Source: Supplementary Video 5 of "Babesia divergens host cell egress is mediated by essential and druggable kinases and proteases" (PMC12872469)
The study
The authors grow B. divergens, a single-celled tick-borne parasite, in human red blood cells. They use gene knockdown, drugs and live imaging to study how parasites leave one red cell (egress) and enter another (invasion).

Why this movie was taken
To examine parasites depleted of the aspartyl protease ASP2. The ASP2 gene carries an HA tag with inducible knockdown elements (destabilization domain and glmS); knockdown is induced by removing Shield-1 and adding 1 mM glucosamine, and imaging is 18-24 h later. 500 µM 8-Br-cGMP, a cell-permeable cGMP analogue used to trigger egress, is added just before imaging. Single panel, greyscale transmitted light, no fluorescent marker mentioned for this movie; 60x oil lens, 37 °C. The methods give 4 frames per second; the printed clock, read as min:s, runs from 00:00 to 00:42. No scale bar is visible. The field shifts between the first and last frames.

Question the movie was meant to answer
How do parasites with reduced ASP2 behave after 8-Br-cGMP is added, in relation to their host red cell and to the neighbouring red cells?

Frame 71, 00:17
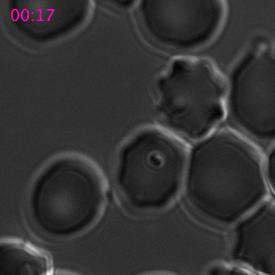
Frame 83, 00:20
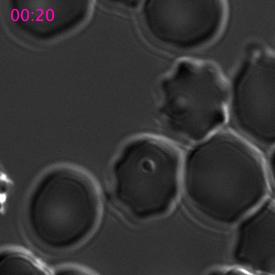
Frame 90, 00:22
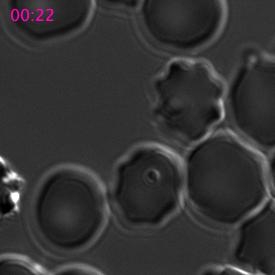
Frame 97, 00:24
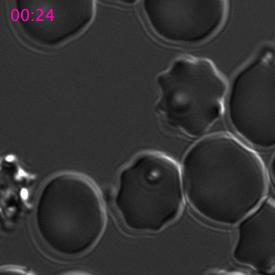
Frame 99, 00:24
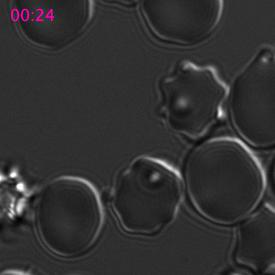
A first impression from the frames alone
Parasite stalls for about 16 s after host folding ends, then resumes movement and leaves an unlysed host. Seen: after the thin link disappears (between frames 64 and 69) the body stays compact and nearly in place until about frame 131. It then runs toward the side facing the smooth cell, along the cell to its far lower part, then to the rim facing the large neighbour. It is in open medium by frame 164. The host stays dark throughout. Inference: this is a reversible, late arrest and not failure to attach or to generate force. It could be a pocket that never sealed, or a surface stall that ended when the motor restarted. Known from Plasmodium: merozoites whose entry pore does not reseal can be ejected after host crenation. The resumption of apparent gliding is the unexpected part, because a secretion defect alone would predict weak adhesion and loss, not a long stable hold followed by travel. One parasite and no matched control here.

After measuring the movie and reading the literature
Blocked parasite holds still, then lets go
One Babesia parasite short of the protease ASP2 folded a red cell, sat nearly still on it for about 16 seconds, then wandered over it for about 7 seconds and came off, leaving the cell unburst; the source paper already shows what appears to be this same parasite holding on and then detaching.

What could not be tested comes first. This is one parasite in one ASP2 film, without a matched Shield-1 control, a membrane dye or an actin inhibitor. So the cause of the hold, its site (surface or pocket) and whether the motor restarted are untested.

Normal Babesia divergens entry takes about 11 s: binding, hard folding of the red cell, then sliding in (Fig. 1c). Here an ASP2-depleted parasite lands at about frame 20, folds its target and stays joined to the host edge by a crease until frame 66. The crease is gone one frame later and the host outline springs back.

The pause is real. For 64 steps, about 16 s, the compact body keeps its place on a host about 66 px wide: median step 1.6 px, net shift about 7 px. It then jumps 17 px twice in three frames, turns about 260 degrees around the host, jitters at the rim and is outside by frames 158-159. The host stays darker than background, whereas a ghost in the same film fades to background, so lysis would have shown.

A late failure after attachment and folding is well supported, and the paper concludes it from 17 ASP2 parasites. Resumed motility is open. Steps after release are jerky (lag-1 0.10, then -0.06), like the free body later (-0.22) and unlike a second body that crosses the neighbour smoothly (net/path 0.95). Against that reading, a random walk with these steps turns so far in only 4% of runs early on, though 12% over the whole track, and 3 px of position error would hide real persistence. The reader's argument that a secretion defect predicts weak adhesion does not hold: the authors expect rhoptry failure after firm attachment, and the preprint says ASP2 parasites bind strongly.

One cell in the film without knockdown keeps its parasite to the end; once visible again it moves a median 0.55 px per frame. One ASP3-depleted parasite folds and moves in bouts without a long hold. Neither is a matched control.

Figure 4e appears to show this parasite at 11.75 s, 26.75 s and, detached, at 34.50 s. The hold and loss are therefore in print; only the length of the hold and the wandering go unremarked. Wild-type B. bovis also pause, and detach without entry, so the remaining novelty is small. Pause and release times in many depleted and replete parasites would settle whether ASP2 matters.

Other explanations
1. Resumed gliding on the surface, a version of the release step (about 45%). For: large one-way turn, p=0.03-0.04 in the early window; lag-2 correlation 0.41; a second body in the same film crosses the large neighbour with similar step size (median 9.1 px, net/path 0.95). Against: the turn is not significant over the full track (p=0.12), steps are jerky, and with an assumed 7-8 um red cell the 17 px jumps are about 8 um/s, above the 1.2 um/s maximum for B. bovis on another substrate. That second body also exceeds 1.2 um/s, so the speed argument is weak.
2. Unsealed pocket with ejection (about 20%). For: compact ringed body resembling an entered parasite. Against: it crosses the host face before leaving. Not resolvable in one focal plane.
3. True entry, then exit without lysis (about 5%). Against: no rounding or fading at 157-159; the ghost shows fading would be seen.
4. Body that leaves is not the one held: about 5% up to 159 (followed frame by frame; defocused after 144); 10-15% for the body at 163-171.
5. Drift, splice or focus artefact (under 5%): motion is relative to the host; no duplicates.
6. Nothing to do with ASP2: wild-type B. bovis also pause and detach without entry. Cannot be excluded with one parasite.

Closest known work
Nearest: PMC12872469, the source paper (opened): apparently the same parasite, same hold and detachment; new is only the pause length and the path before loss. PMC10002801, its preprint (passages read): same, and says wild-type and ASP2-depleted parasites 'typically bind strongly to a single host cell' while ASP3-depleted ones keep gliding. Nearest independent: PMC3323635 (passages read): B. bovis merozoites pause, move at variable speed, touch several cells, and detach without entering while pulling the membrane; wild type, no ASP2. PMC5928414 (passages read): PMIX depletion blocks P. falciparum invasion with a rhoptry defect; no such time course in passages read. PMC6148197 (passages read): B. divergens films; no hold-and-release in passages read. PMC10113190 (passages read): plasmepsin X processing, not this event. PMC7723409, PMC7644091: abstract openings only.

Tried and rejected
Automatic tracking without hand seeds slid to the host rim after about frame 97. Clock-change detection failed because compression alters the digits. A free merozoite in Video 1 was tried as a passive comparator but its steps persist (lag-1 0.64), so it is not a diffusion standard. Dark debris moves 0.3 px rms in 159-171 and is probably stuck, so it tests drift only. First-round reliance on lag-1 correlation was weakened: position error can hide persistence.

